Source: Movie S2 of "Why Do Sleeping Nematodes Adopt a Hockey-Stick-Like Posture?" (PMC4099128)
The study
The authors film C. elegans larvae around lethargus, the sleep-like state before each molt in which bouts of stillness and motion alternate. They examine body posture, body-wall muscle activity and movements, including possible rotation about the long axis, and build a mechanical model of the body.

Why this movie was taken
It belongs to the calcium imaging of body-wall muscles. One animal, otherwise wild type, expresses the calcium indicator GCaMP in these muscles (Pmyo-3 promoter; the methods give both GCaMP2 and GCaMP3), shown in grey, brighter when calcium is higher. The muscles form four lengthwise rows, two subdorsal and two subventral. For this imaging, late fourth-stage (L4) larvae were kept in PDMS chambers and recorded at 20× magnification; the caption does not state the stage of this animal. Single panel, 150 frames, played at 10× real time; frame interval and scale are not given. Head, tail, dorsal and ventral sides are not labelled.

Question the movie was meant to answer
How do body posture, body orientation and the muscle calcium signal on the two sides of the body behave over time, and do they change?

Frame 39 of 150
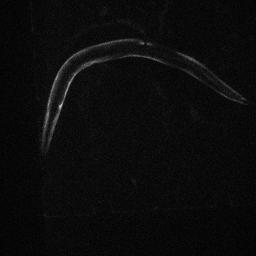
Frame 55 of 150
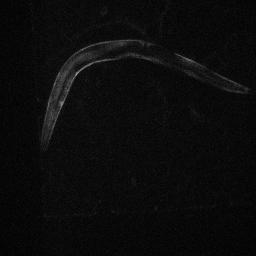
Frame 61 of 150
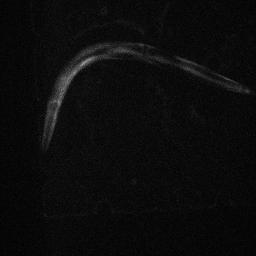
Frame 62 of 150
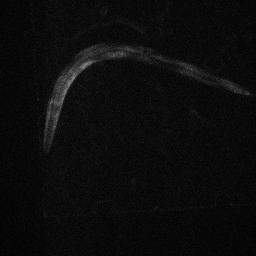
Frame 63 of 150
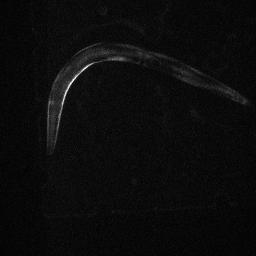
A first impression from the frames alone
Calcium signal climbs in outer-side muscle before that muscle is carried to the inside. Seen: convex-side signal brightens over the flattening stretch by about frame 39, spreads into the interior from about frame 47, and becomes a strong interior band at frames 58-61, before the edge lines sharpen at frame 63. Rotation should mainly redistribute light, yet the earlier notes found the summed signal in the bend rising while both ends changed little. Inference: activation of muscle on the wrong side of the bend may store mechanical stress that rolling releases. Only the order is supported, and early turning mixes the rows.

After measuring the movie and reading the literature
Outer-side muscle brightens before a sleeping worm rolls
In the one roll filmed with a calcium indicator (1 of 1), muscle on the outside of part of a worm's body bend brightened as the bend flattened and about ten frames before the body visibly rolled over; whether it drives the roll, as a published model proposes, is untested.

Everything here rests on one roll in one animal. The paper has no second calcium movie, the recording has no calcium-insensitive reference, and nothing was perturbed. Cause cannot be tested.

What is seen: a larva in a single bend flattens it and then rolls about its long axis, which the paper calls a flip. In two of three bend segments, those nearer the paired spots, the convex side brightens from frames 34-37 and gains 24-33% by frames 42-44, with or without edge detection. Light fills the interior there only at frames 41-46. Rolling bands cross at frames 50-62 and the end mark changes sides at frames 62-66. The same rule gave no false onset in 40 tests on quiet frames.

Several measurements narrow the first reader's version. The third segment, nearer the end mark, does not brighten before its interior fills. The concave half next to the spots also rises by 10-13%. The left end dims, offsetting nearly 40% of the early local gain. The apex begins to move at frames 29-30, before the signal is detected. So the rise precedes the roll, not the flattening.

Is it calcium? I simulated rolling four rows of constant brightness, with and without optical sectioning. The outer side gained at most 4%, against 21-25% observed. The whole-worm sum, measured without straightening, rises 18% by frame 66 and is nearly back by the last frame, long after the roll. Passive shortening should add under 10% by my estimate. I put a real calcium rise before substantial rolling at about 78%. Body twist and local compression are not fully excluded.

What is untested: whether this activity drives the roll or stores stress that rolling releases. Ordinary unbending followed by a separate roll would look much the same, and the two muscle rows on the outer side cannot be told apart.

The source paper's four figures do not plot this sequence, and its Discussion says flip dynamics could not be resolved. Its spring model imposes contraction of rows that start outside and arrive inside. Schwarz and Bringmann (PMC5384828) proposed the same explanation in words: convex-side contraction, then a roll that places that muscle on the concave side. Their calcium data are from SIA neurons; I found no muscle recording in the parts read.

The idea is therefore known. The remainder is a single muscle-level observation consistent with it. A ratiometric, volumetric recording of several flips would decide.

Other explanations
1. Roll or focus redistributes light. About 8% as main cause of the early rise; certain for the interior filling at f47-63. For: width change at f35-39 in s90-112. Against: null model gives at most +4% outer. The model assumes a rigid round body, so twist or deformation is not covered.

2. Passive shortening concentrates the indicator. About 12%. For: flattening overlaps the rise, body length falls about 4%, and the left end loses light. Against: my estimate is under 10% local shortening against 24-32%. It was not measured on cell landmarks.

3. Ordinary dorsoventral unbending, with the roll a separate later event (a real calcium rise but not a cause of the roll). About 40%. For: flattening and signal start within about 5 frames; Fig. 2 ties calcium to curvature. Against: the bend sum stays high through the roll. One event cannot decide.

4. Axial sliding between segments. About 7%. For: left-end loss of 733 against a gain of 1892 at f35-39. Against: net 2206 at f40-44 and 20458 at f64-70.

Rivals 1, 2 and 4 compete with the calcium rise; rival 3 competes with the causal reading and its percentage is separate.

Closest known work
Nearest: PMC5384828 (Schwarz & Bringmann, eLife 2017; opened in parts). Same: its text and Fig. 7C legend propose that musculature on the convex side contracts and the confined worm rolls 180 degrees to put it on the concave side. This is the reader's inference. It shows SIA neuron calcium coincident with flips (14 and 12 flips) and optogenetic induction of flips. Different: a word search for myo-3 and muscle imaging returned no muscle calcium recording, and the convex contraction is presented as hypothetical. Left as new: only the muscle-level signal and its order, in one event.
PMC4099128 (source, opened): same order imposed in a model; not measured.
PMC4277086 (opened, passages): muscle GCaMP3 and curvature timing in crawling and swimming; no flips in the passages read.
PMC9448323 (opened, passages): embryo flips between dorsal and ventral coiling; calcium in RIS and ALA, no muscle timing in the passages read.
PMC3531390 and PMC10837012: search results only, not opened.

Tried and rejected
- Calcium as the first event: not supported, apex moves at f29-30.
- Rise along the whole convex side: came out against, none first at s40-70.
- Purely convex early rise: came out against, inner half of s90-112 also up 10-13%.
- Ends unchanged: came out against, left end falls.
- Saturation and background: excluded for the rise.
- Post-roll segment traces: straightening is unstable after about f75 (left end dips to 0.75, s40-70 inner edge swings widely). The return to baseline therefore rests on the union mask. Bend s40-110 ends 5% below baseline, so geometry or bleaching may contribute a few percent.
- Fixed image boxes: biased by motion, not used.
- Column-wise peak finder: mislabelled edges, its intensities discarded.
- Local turning angle: too noisy for lead/lag.
- Resolving the two outer rows to test out-of-phase activation: bands merge at f56-61.
- Real time per frame: '10x real-time' is ambiguous, so intervals stay in frames.

